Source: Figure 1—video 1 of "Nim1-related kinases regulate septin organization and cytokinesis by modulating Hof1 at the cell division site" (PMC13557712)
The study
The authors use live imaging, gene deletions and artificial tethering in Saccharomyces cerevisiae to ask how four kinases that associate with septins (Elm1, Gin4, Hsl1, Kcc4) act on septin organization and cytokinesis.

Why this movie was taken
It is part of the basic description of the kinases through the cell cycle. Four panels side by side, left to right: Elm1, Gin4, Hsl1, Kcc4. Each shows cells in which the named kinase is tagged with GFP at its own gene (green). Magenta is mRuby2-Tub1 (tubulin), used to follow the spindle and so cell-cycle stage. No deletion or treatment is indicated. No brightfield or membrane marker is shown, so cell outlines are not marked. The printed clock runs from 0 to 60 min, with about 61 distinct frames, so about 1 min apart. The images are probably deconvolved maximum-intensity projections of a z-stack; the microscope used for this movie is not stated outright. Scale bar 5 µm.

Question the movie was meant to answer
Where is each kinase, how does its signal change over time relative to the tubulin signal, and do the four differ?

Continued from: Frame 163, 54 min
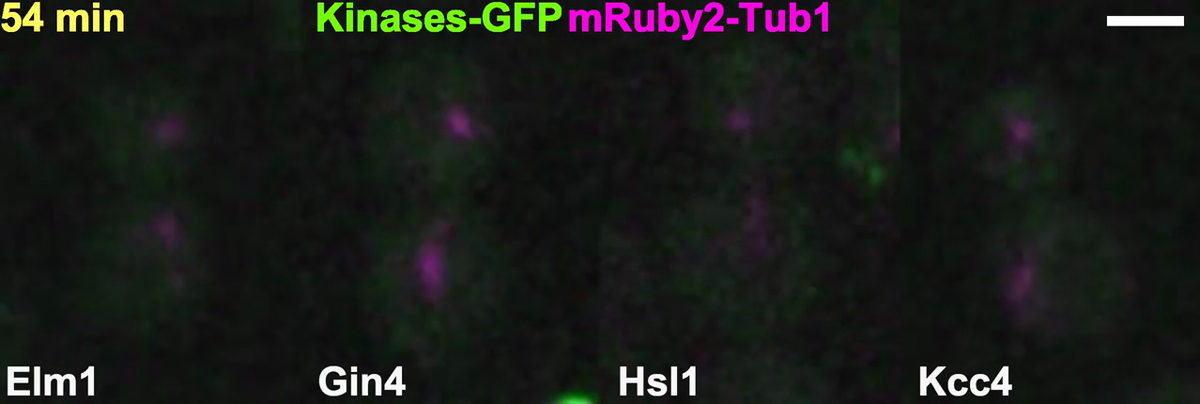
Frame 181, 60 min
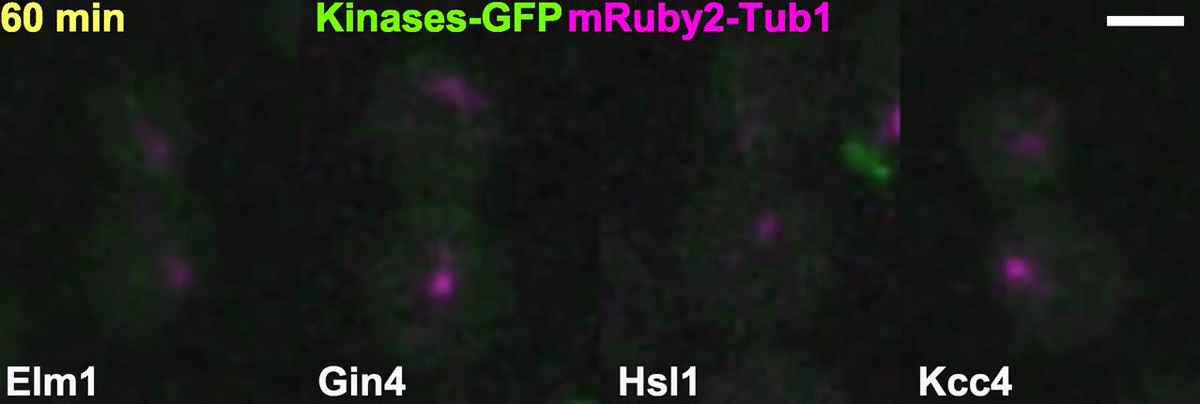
The eight daughter nuclei's poles now appear to be in early G1: each pole is an independent microtubule organiser, and no kinase has rebuilt a discrete collar at the old neck or a new bud site. In the Kcc4 mother, a bright focus sends out two diverging processes at 56 min and again at 58 min, as expected for cytoplasmic microtubules growing and shrinking from one spindle pole body. Gin4's mother-side bar likewise contracts into a compact focus, supporting the earlier reading of a microtubule bundle on one pole.

Gin4's two poles move farther apart, and Elm1's mother-side pole moves away from the neck after 56 min. The earlier inward relaxation was therefore not lasting; cortical pulling or pushing by microtubules could now be moving the nuclei.

A neighbour's Hsl1 consolidates from patches into a bright bar, probably a collar, further arguing that bleaching does not explain the loss. A neighbour's Gin4 fades abruptly after 57 min, through release or movement from view. Gin4's faint mother-side haze is too diffuse to call recruitment.

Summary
The septin collar at the bud neck holds all four kinases early on, but Kcc4 leaves it before anaphase and the other three only as the cells finish mitosis. Until about 26 min short preanaphase spindles rock in the mothers, probably moved by cytoplasmic microtubules, while Elm1, Gin4 and Hsl1 stay at the neck. Kcc4 is steady until about 11 min, near half by 20 min and about a fifth by 29 min. Hsl1's spindle begins stretching around 26 min, Elm1's and Gin4's after 28 min and Kcc4's at 31 min, and all pass through the neck. Kcc4 reaches background by about 37 min. Hsl1 declines slowly after about 33 min and faster after 42 min, nearly gone by 48 min. Elm1 fades mostly at 40–44 min. Gin4's dense band collapses at 44–46 min, as a haze rises in mother and bud. Spindles break down by about 50 min, abruptly at 48–50 min in the Gin4 and Kcc4 cells. At 60 min separate tubulin foci remain, as expected in early G1, and no kinase has rebuilt a discrete neck structure in the followed cells.

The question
Partly answered. Location is clear: each kinase sits at the neck before anaphase, and Elm1, Gin4 and Hsl1 remain there with long spindles (38 min). All are lost by 60 min. The clearest difference is timing: Kcc4 drains away over some 25 min, mostly before its spindle stretches, whereas Elm1, Gin4 and Hsl1 leave within a few minutes of one another around the end of anaphase, Gin4 abruptly, Hsl1 slowly then fast. In the Kcc4 and Gin4 cells, loss precedes visible spindle breakdown (46–50 min). However, there is one followed cell per kinase, recruitment in these cells happened before the movie, Elm1 is weak and Gin4 looks saturated. Relative amounts and the exact order of the three late kinases are therefore unproven, and without a septin or membrane marker loss cannot be tied to ring splitting or cytokinesis.

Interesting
1. Kcc4 falls to about a fifth before its cell's anaphase. Its mother's haze dims far less, so bleaching explains only part. I am fairly confident of the early loss in this cell, not of its cause, which could be release or turnover. More cells aligned to spindle elongation, a metaphase arrest and a bleaching control would test it.

2. Gin4 leaves within about two minutes while haze appears in both cells, suggesting release rather than destruction, perhaps triggered by dephosphorylation at mitotic exit. I am moderately confident of release, less of the trigger. Unsaturated imaging with a septin marker and a Cdc14 or mitotic exit network mutant would test it.

3. Hsl1 stays substantially at the neck for more than ten minutes after anaphase begins, although other work makes it an APC/C target. Neck-bound Hsl1 may be protected, or degradation may wait for Cdh1. Persistence is clear in this cell; the explanation is a guess. Degron mutants, *cdh1* deletion and photobleaching to measure exchange would separate these.

4. Gin4's spindle surges into the bud at 32 min and retreats by 34 min, suggesting alternating cortical dynein pulling. I am fairly sure of the movement, unsure of the force. *dyn1* or *num1* deletions would test it, with untagged Gin4 as a control.

